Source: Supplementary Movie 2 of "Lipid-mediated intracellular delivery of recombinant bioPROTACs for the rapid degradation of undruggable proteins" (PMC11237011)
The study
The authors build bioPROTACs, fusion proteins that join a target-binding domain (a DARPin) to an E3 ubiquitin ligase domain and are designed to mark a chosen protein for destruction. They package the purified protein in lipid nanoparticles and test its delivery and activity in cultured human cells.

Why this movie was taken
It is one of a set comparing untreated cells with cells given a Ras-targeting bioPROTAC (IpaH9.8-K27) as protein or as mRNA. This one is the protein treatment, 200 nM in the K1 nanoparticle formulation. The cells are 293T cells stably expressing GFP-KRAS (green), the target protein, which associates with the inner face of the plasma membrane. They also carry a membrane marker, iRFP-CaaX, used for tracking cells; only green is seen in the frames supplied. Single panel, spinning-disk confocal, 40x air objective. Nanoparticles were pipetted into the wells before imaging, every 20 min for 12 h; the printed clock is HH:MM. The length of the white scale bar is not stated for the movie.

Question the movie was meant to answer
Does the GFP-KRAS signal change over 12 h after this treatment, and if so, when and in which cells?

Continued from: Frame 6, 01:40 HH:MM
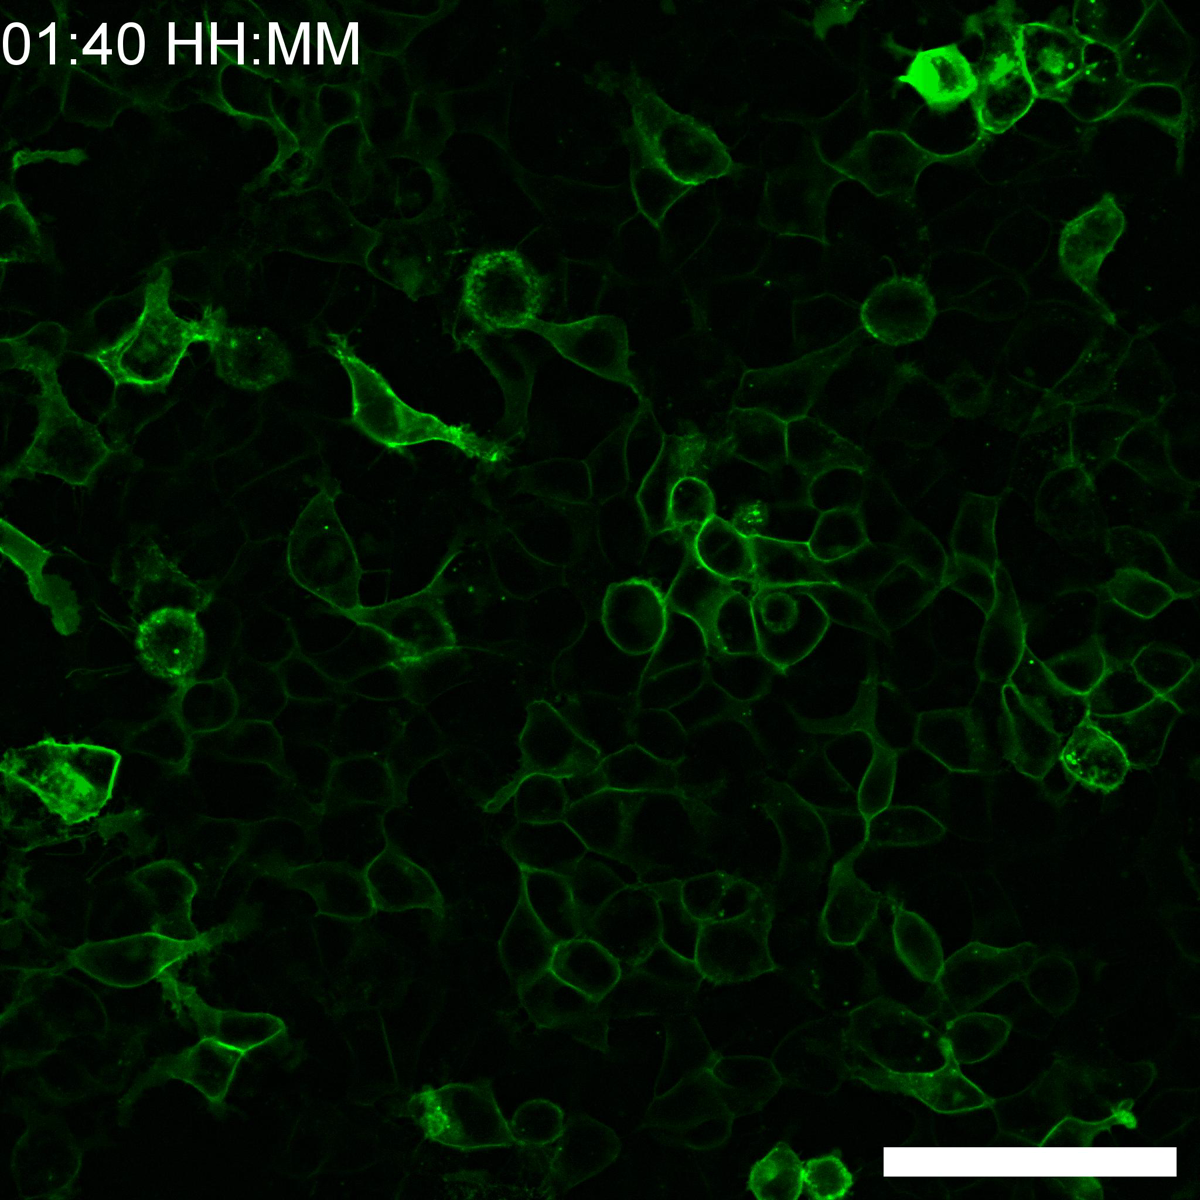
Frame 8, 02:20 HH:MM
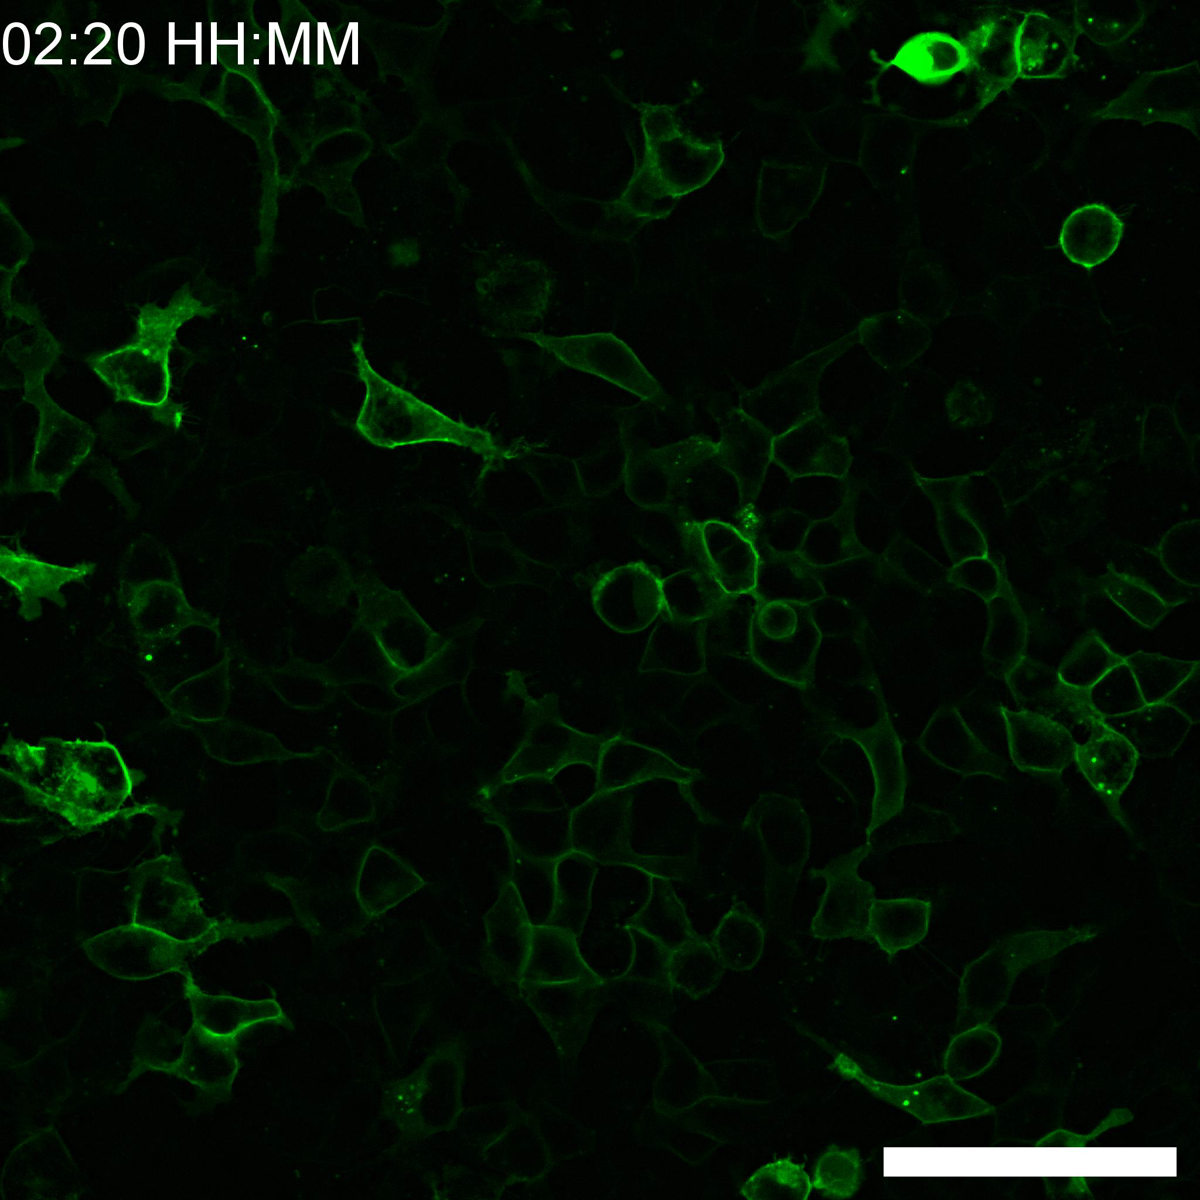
The cells have now lost more than half of their GFP-KRAS signal, because loss keeps outrunning replacement. Dimming continues through 02:00 and 02:20, and faint borders across the upper and left sheet have nearly vanished. Surviving borders remain thin and sharp, so focus loss alone is a poor explanation, and untreated cells stay within about 3% of their starting signal at this time, which argues against bleaching. The timing fits ready-made ligase escaping endosomes and sending KRAS to the proteasome, the route by which natural IpaH9.8 destroys its host targets (PMC5644667).

Loss is uneven. The bottom cell that held the cluster of KRAS-lined rings has lost most of its rim but keeps a few internal spots, perhaps an endomembrane pool less accessible to the ligase. The saturated upper-right cell and the left-edge cell stay bright, probably because their pools are larger or their dose smaller; saturation could also hide a partial decline.

The beaded ring at upper right gave way by 02:00 to two smaller adjoining cells, probably daughters, supporting mitotic rounding there. The rounded neighbour of the bottom cell likewise became two abutting cells by 02:00. The other upper beaded ball faded to a hazy patch without visible division. The teardrop-shaped cell farther right has rounded fully by 02:20.

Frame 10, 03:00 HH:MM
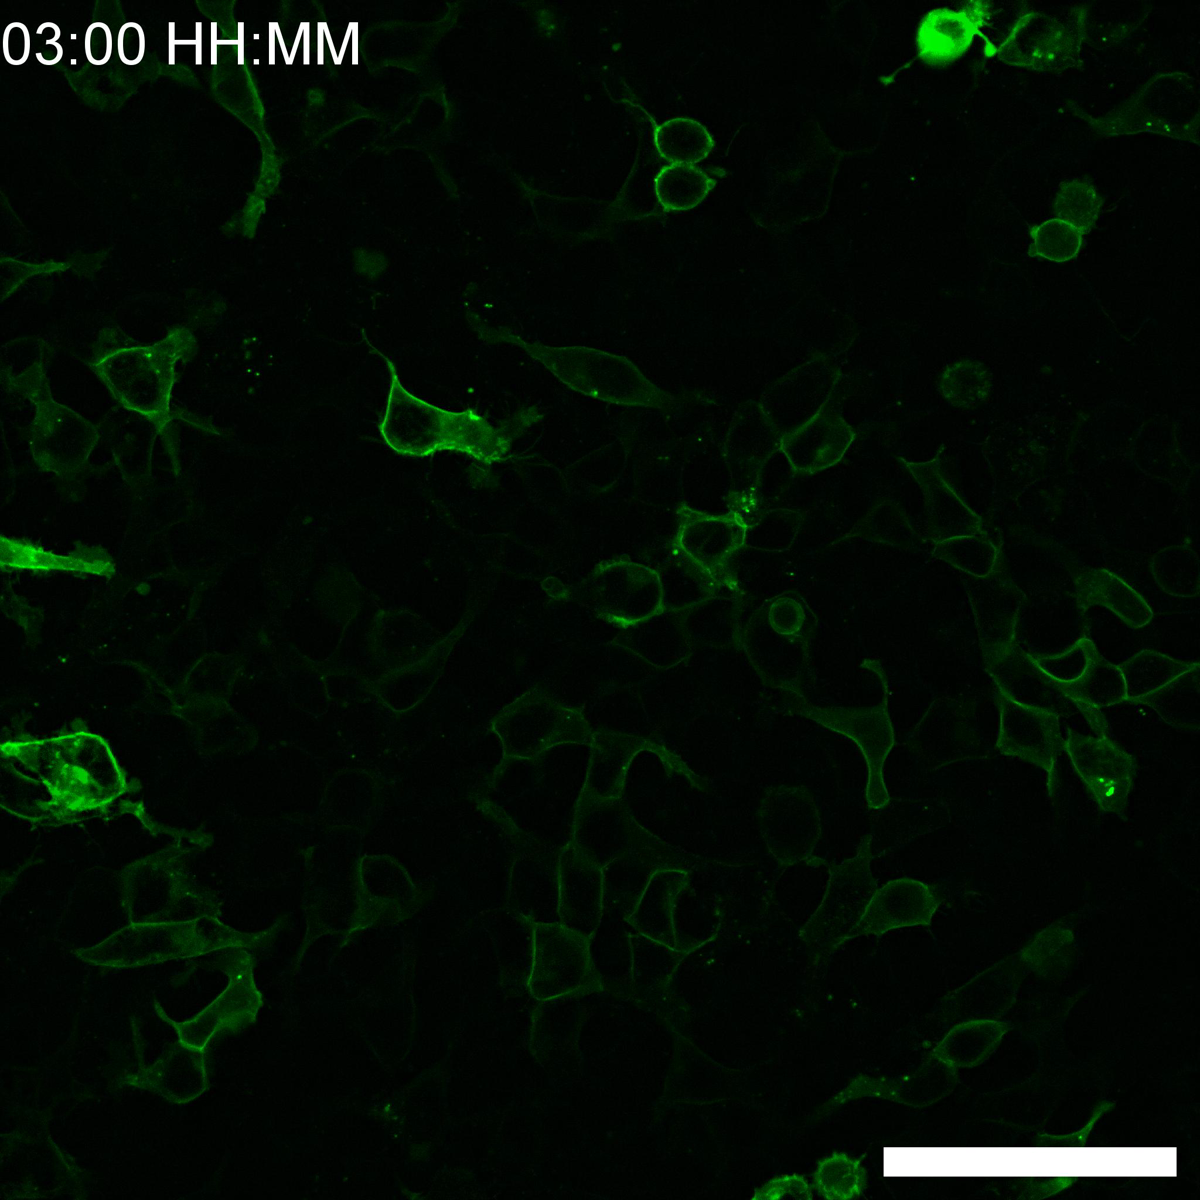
The cells keep losing GFP-KRAS faster than they make it. The network low in the centre was still joined at 02:40 but has broken into a few outlined cells by 03:00, and many left-centre cells have almost disappeared. In one left-centre cell, the rim and internal haze faded by 02:40 while several specks remained, and those largely went by 03:00. This suggests plasma-membrane KRAS is depleted before a vesicular pool, perhaps endosomal or lysosomal, where ligase reaches it less easily. Neighbours fade unequally, which uniform bleaching would not readily produce and which fits uneven delivery or KRAS supply. The saturated upper-right cell and the left-edge cell persist.

Loss of signal does not mean general cell death. The former teardrop cell stayed round at 02:40 and is now two adjoining daughters. A polygonal cell at the top rounded by 02:40 and is now also a pair, each with a KRAS-lined rim. These cells were probably already committed to mitosis, so their division does not test whether KRAS loss slows later cycling.

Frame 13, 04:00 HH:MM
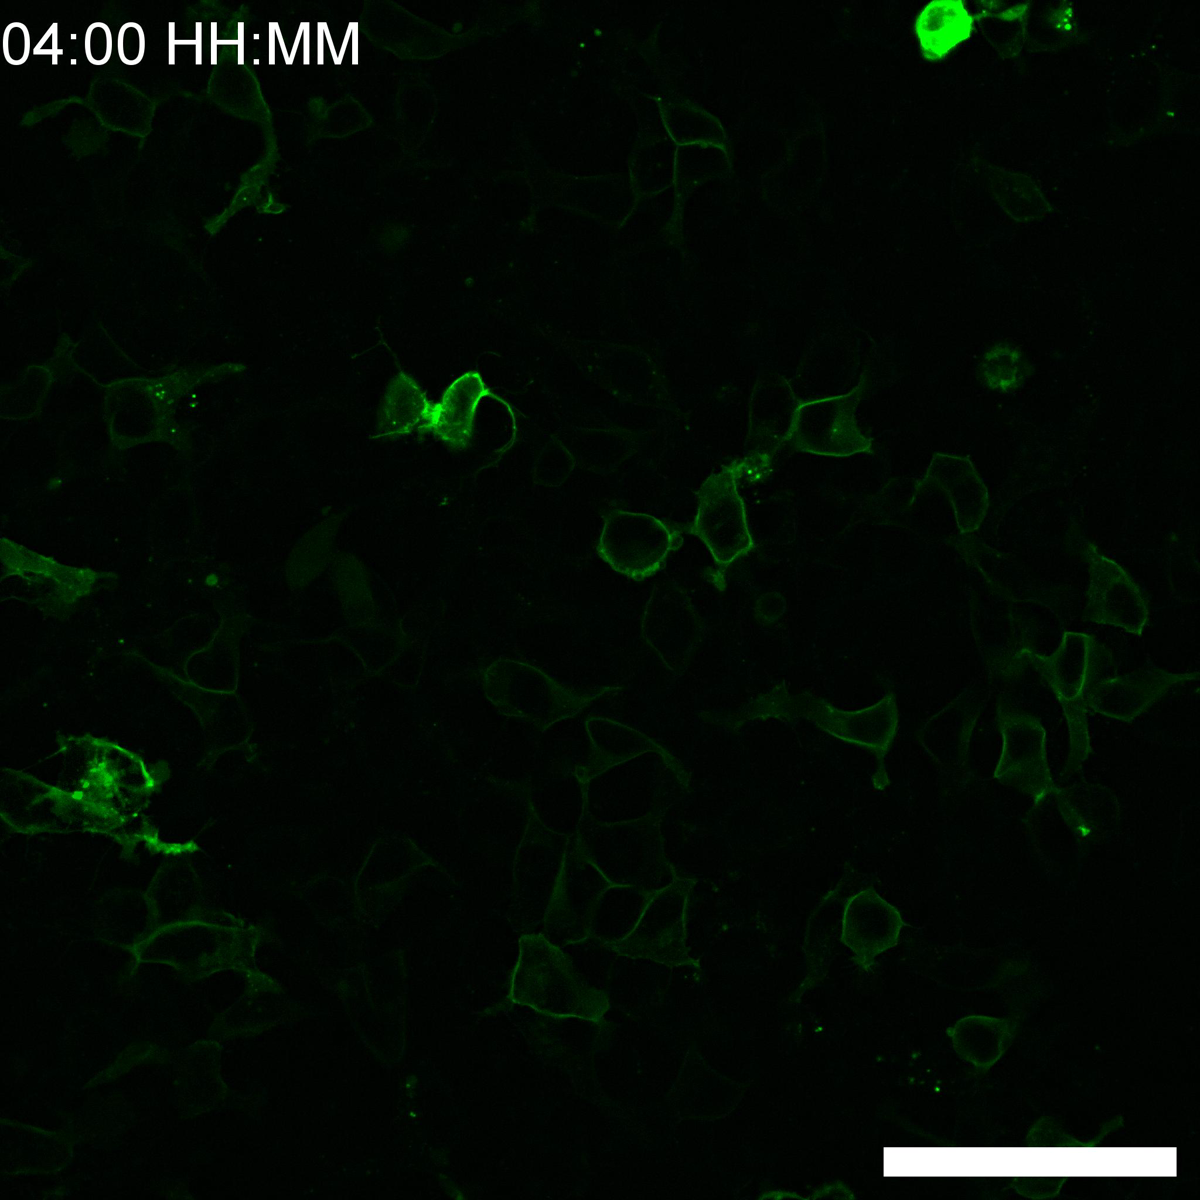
The cells continue to lose GFP-KRAS, and depletion is now reaching strong expressers. At the left edge, the elongated bright cell dims steadily, and the large one below loses its smooth rim in stages, leaving broken membrane and internal clumps; movement or focal height may contribute there. In the triangular cell at upper left, the rim fades while internal specks become clear by 03:20 and persist. This supports faster loss from the plasma membrane than from a vesicular pool, perhaps endosomal or lysosomal. Several central rims remain sharp, so focus loss cannot explain the whole decline. The saturated upper-right cell persists.

Cells still divide and spread. The two earlier daughter pairs flatten and dim, partly because re-spreading unfolds membrane. A bright, tailed cell rounds by 03:40 on retraction fibres, then becomes two lobes with an intense junction by 04:00, probably a late division. Two left-centre cells show weak, rimless haze, possibly cytosolic GFP or autofluorescence.

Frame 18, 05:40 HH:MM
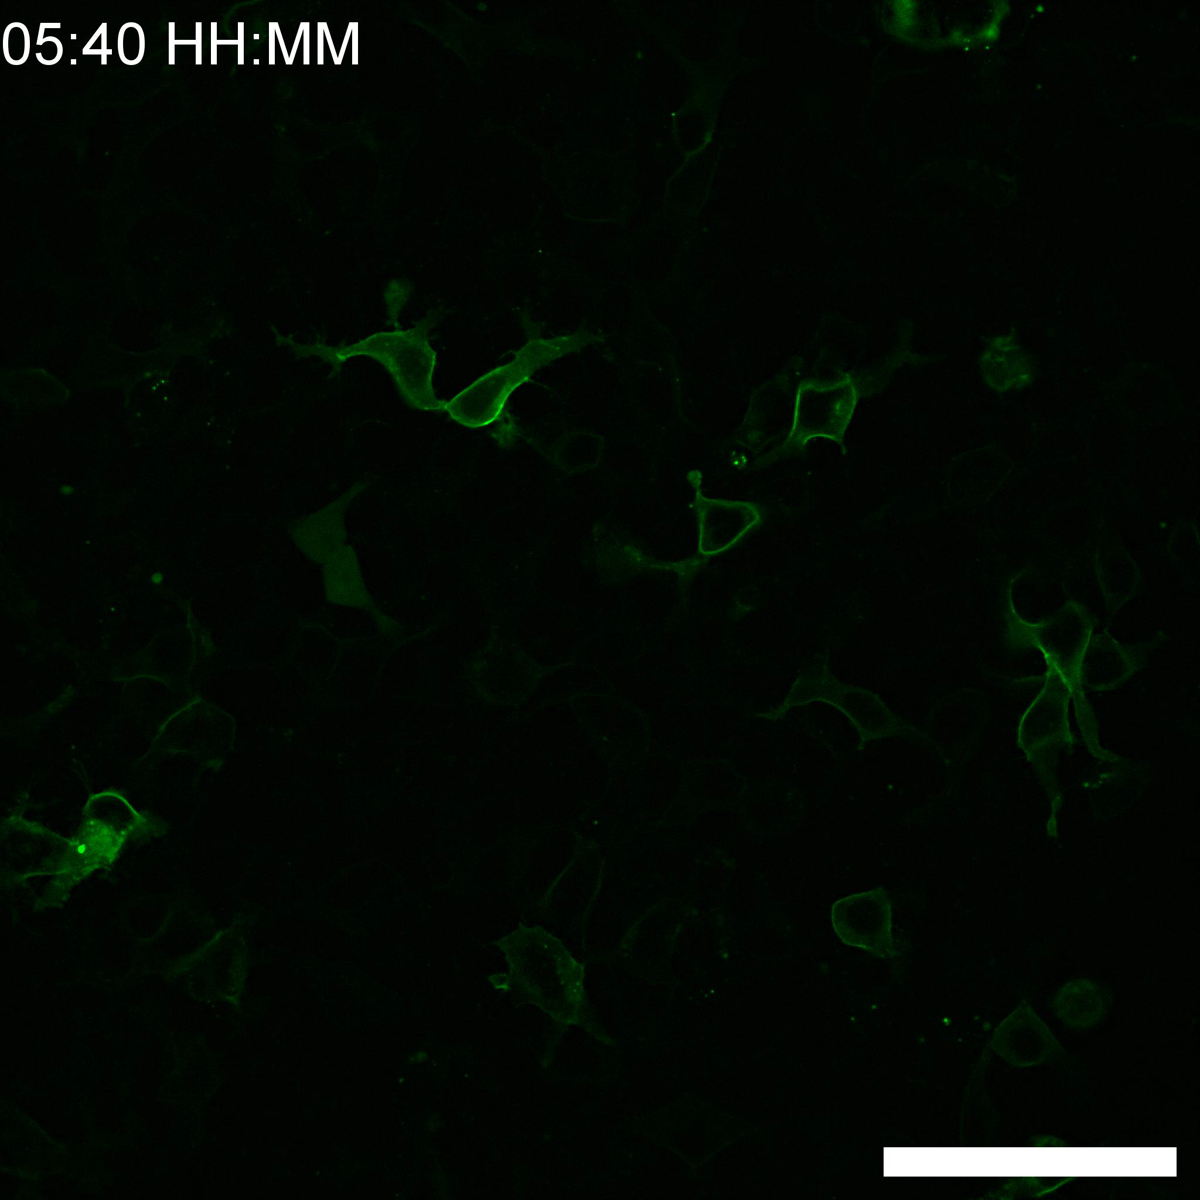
The cells keep clearing GFP-KRAS faster than they replace it, and few now retain an obvious membrane pool. The lower-central network is almost gone by 05:20. One round central cell, its rim beaded with blebs, stays undivided through 05:00; the rim then breaks up and leaves only haze by 05:40, while its triangular neighbour keeps a sharp rim. Such unequal loss still fits differing ligase dose or KRAS supply, although the blebbing cell may have been dying or left focus.

The two left-centre cells have stayed diffusely fluorescent and roughly doubled in brightness as others dim, which argues against bleaching as the main cause. They may hold GFP not attached to KRAS, or mislocalised KRAS, and may also be settling into the focal plane; so large a gain makes autofluorescence unlikely. In the upper-left cell the rim is very faint by 04:20 and goes over the next hour or so, yet specks persist and thin out later, as expected if a vesicular pool lags.

The late daughters re-spread, and their bright junction shrinks as they dim, so membrane unfolding contributes. The saturated cell moves partly out of the field, making its loss hard to judge.

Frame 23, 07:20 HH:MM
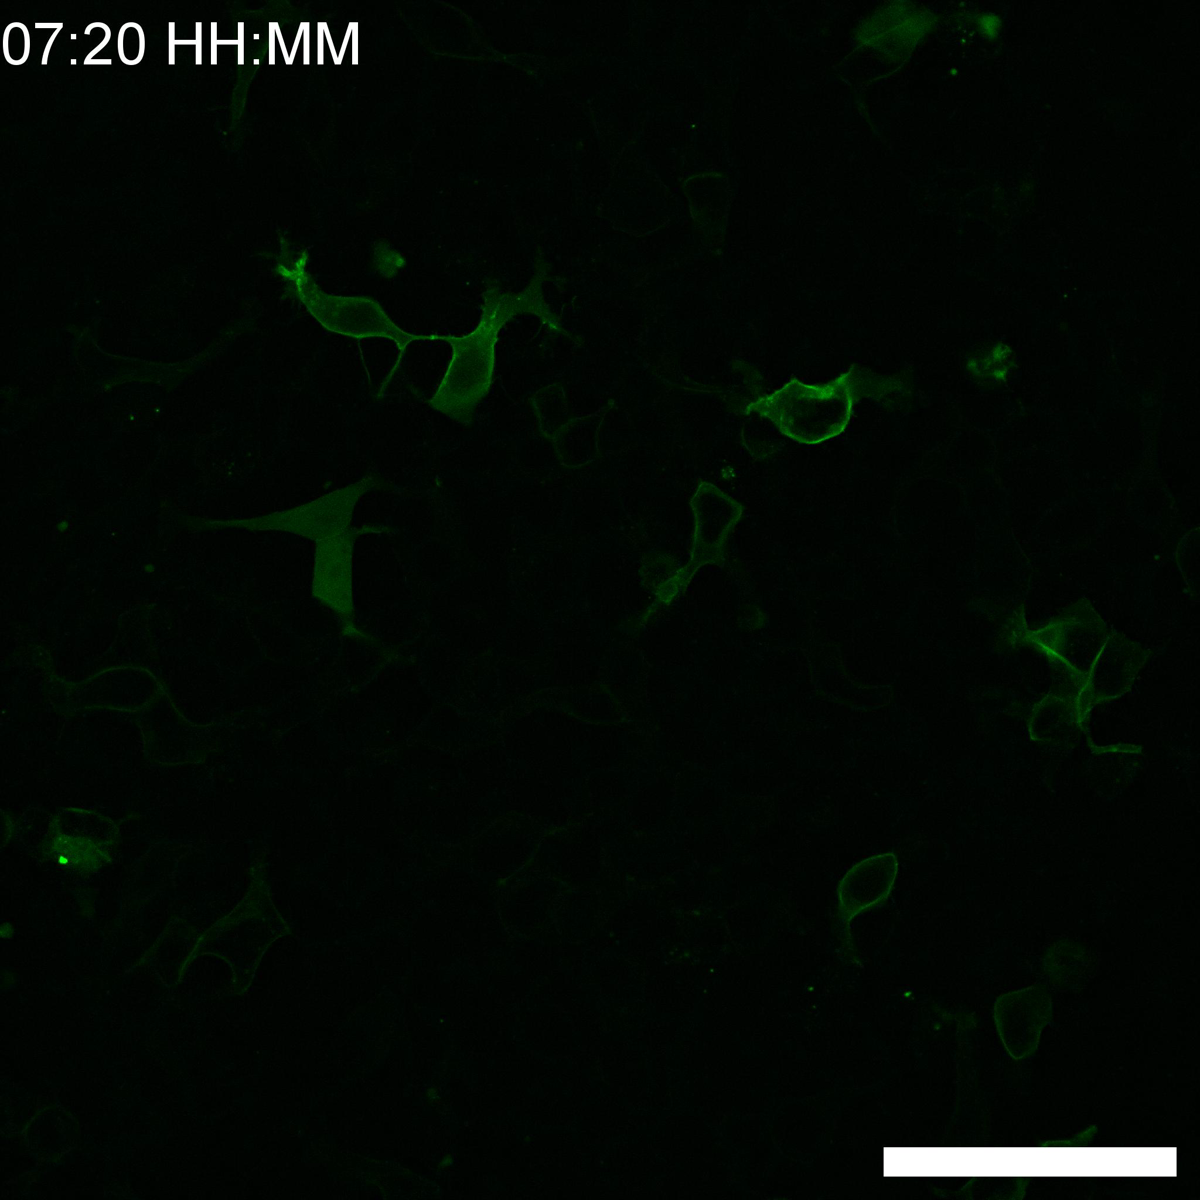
The cells reach a low, patchy GFP-KRAS remainder, and the whole-field signal has stopped falling by about 06:20, roughly 90% below the start. Single cells still fade: the ruffled cell low in the centre nearly vanishes by 06:20, the arched centre-right cell by 06:40, and the large left-edge cell shrinks to a dim clump with one bright spot. Other rims hold through 07:20, and the cell at upper centre-right ends brighter, though its ruffles fold membrane and exaggerate that. In such survivors synthesis probably now matches or exceeds degradation, through low ligase dose, high KRAS supply or ligase running down; a few faint borders persist without clear recovery.

The two left-centre cells extend processes and are now about three times as bright as at 04:00, so they are probably accumulating a GFP species that the ligase does not remove, although spreading into the focal plane could contribute. Their even fill, with no rim or dark nucleus and at most a small dark spot that may be a nucleolus, favours free GFP, which would lack the Ras the DARPin binds.

The late daughters crawl apart on a thinning strand, so low KRAS signal has not stopped motility. The round upper-right body, patchy for hours, loses its outline and collapses into bright lumps, possibly a dying cell.

